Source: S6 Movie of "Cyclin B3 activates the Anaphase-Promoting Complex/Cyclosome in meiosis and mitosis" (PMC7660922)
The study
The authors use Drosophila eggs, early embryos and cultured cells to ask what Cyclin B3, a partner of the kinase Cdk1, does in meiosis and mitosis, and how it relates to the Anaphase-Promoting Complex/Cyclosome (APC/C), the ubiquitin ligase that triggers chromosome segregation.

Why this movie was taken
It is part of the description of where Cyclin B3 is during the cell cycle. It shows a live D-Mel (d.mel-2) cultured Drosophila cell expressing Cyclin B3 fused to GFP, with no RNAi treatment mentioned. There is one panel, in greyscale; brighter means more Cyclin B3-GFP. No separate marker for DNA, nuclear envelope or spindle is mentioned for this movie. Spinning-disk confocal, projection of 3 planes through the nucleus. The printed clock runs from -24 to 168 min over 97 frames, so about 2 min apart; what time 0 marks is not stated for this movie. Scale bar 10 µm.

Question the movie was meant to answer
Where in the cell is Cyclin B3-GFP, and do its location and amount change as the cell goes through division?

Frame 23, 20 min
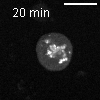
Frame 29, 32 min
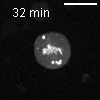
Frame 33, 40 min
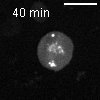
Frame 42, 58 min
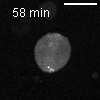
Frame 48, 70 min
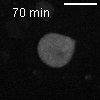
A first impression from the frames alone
Cyclin B3 leaves the plate about 70-80 min before cleavage, with no loss of the soluble pool. Seen: a bright band at 36 min is patchy at 40 min, a haze at 46-52 min and unrecognisable by 58 min. Over the same time the cytoplasm stays as bright or brightens slightly, and the cell remains round. Established: bulk APC/C-driven destruction should lower the soluble pool too. Inference: chromatin binding is switched off separately from destruction, perhaps by phosphorylation or by loss of a binding site, so location and amount of this cyclin may be controlled independently. A local, spindle- or chromosome-restricted destruction replaced by exchange is another possibility.

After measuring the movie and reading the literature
Cyclin B3 leaves chromosomes before cell-wide loss, once
In one slowly dividing fly cell (1 of 2 cells filmed with this protein), the cell-division protein Cyclin B3 faded from the aligned chromosomes over an hour before the cell split, while the dissolved amount fell only later; whether it let go or was destroyed there was not tested.

The tests that would settle the mechanism (a proteasome or APC/C block, FRAP, full stacks, a DNA marker) cannot be run on these files. The one repeat available, the other Cyclin B3 cell (S8), came out against an hour-long gap. The pattern is therefore seen in 1 of 2 cells.

Cyclin B3 partners Cdk1 and, in this paper, helps switch on the APC/C. In S6, after nuclear breakdown, Cyclin B3-GFP sits on the chromosomes and two pole bodies above a diffuse pool.

Seen: the plate signal halves near 40-42 min, whatever threshold is used, and is essentially gone by 56-58 min. Early on it dims within an unchanged outline. Pole bodies stay sharp and fade about 12 min later. The cytoplasm rises to 73-74 units by 60-66 min and only then falls, with a half-life near 65 min. The furrow comes at 128-132 min, 70-76 min after the plate disappears.

Not tested: why. Bound loss (17.8k) and soluble gain (18.5k) nearly match, which suggests release. Yet the cytoplasm was already brightening and slowed while the plate emptied, and the total stopped rising. Destruction on the chromosomes, covered by synthesis or exchange, fits too. Cyclin B-GFP in S3 loses its bound signal with cytoplasm nearly level (44 to 40) while the total falls by a third. S4 supports this only in part, because its cytoplasm also drops. For human Cyclin B1 this question was tested and the answer was destruction, not displacement. The first reader's premise, that destruction must lower the soluble pool at the same time, is therefore unsafe. I put local destruction at about 45% and release at about 35%; these are judgements. A plate leaving the imaged planes is unlikely but not excluded.

The gap may belong to this cell. The authors call over-expression toxic, and this cell is late, though within the control range. In weakly labelled S8 the plate is still marked at 27 min, anaphase is at 30 min, and soluble signal is already falling.

The paper shows this cell at 34 and 132 min, skipping the interval, and says levels fall rapidly starting in anaphase. What is left as new beyond PMC11445581 is the same order for fly Cyclin B3, with a long gap, in one cell.

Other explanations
1. Release from chromosomes without destruction, about 35%. For: bound loss 17.8k against soluble gain 18.5k (bound loss 14.5-16.7k with the flank sample), total nearly constant. Against: no acceleration of the cytoplasm; the earlier trend alone explains the gain; poles lose it too, 12 min later. Not excluded.
2. Plate leaves the imaged planes or turns, about 12%. For: no DNA marker, cell rotates, a dark patch right of centre from 60 min. Against: constant footprint at 36-48 min, sharp poles in the same frames, plate never returns.
3. Hidden chromosome separation or decondensation at 50-60 min, about 8%. For: faint pole-to-pole streak and bright polar areas at 52-64 min. Against: the cell stays round until 128 min. Dark areas at the ends at 132 min may be chromatin, but S4 shows similar dark holes before cleavage that are not the plate, so this is weak evidence.
4. Bleaching: not the cause of the plate loss, as the cytoplasm brightens; it may add to the slow later fall. Far background is steady (9.25 to 9.65).
5. Saturation or display scaling: few clipped pixels, which would make the true loss larger; unknown gamma makes the mass balance approximate.

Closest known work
Nearest: PMC11445581 (opened in passages): human Cyclin B1 disappears first from chromosomes, spindle and centrosomes, later from cytoplasm; inhibitors show destruction rather than displacement. Same: order of loss and the question. Differs: Cyclin B1, human, gap of minutes. It cites Clute & Pines 1999 and Huang & Raff 1999 (Drosophila Cyclin B: centrosomes, then spindle and chromosomes); I opened neither (a check did not find the latter).
PMC6706241 (opened in passages): Drosophila S2 Cyclin B1-GFP, centrosomal pool most resistant. Similar to poles outlasting the plate; different cyclin.
PMC11152073 (opened in passages): cites that Drosophila Cyclins A, B, B3 are degraded in sequence, B3 late in anaphase; no bound versus soluble comparison in the passages.
PMC2991249 (opened in passages): worm Cyclin B3 function; no matching result there.
PMC3594322 (abstract only): Cyclin B1 chromosome-binding sequences.
Left as new: the same order for Drosophila Cyclin B3, with an hour-long gap, in one cell.

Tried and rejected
- S8, first measure: chromosome enrichment 1.56-1.62 even in anaphase, biased by cell thickness. Local ring with shifted-mask null: 1.17 at 24 min (null 1.00 +- 0.08), 1.55 at 27 (0.96 +- 0.14), 1.42 at 30 (1.03 +- 0.11, 21 shifts), 1.15 at 33 (0.91 +- 0.13), while the ring falls 78.0, 61.0, 47.6, 26.4. Taken at face value the soluble pool falls before the chromosomal one, against the S6 order; by eye no chromatid signal is clear at 30 min, so noise prevents ranking.
- S3: first segmentation lost frames; redone with a fixed circle. Cytoplasm does fall slightly, 44 to 40.
- S4: automatic mask merged neighbours (discarded). Fixed circle (cell position judged by eye, early frames partly saturated): bound 16.6k to about 0 from 40 to 44 min, but cytoplasm also 88 to 72 and already down from 113 at 4 min. Only partial support.
- Mass balance as proof of release: rejected, because of the earlier rise.
- Broken-line fit of flank cytoplasm over 10-64 min finds its break at 20 min, not at the plate loss.
- S6 totals after about 130 min are unreliable as cells leave or enter.

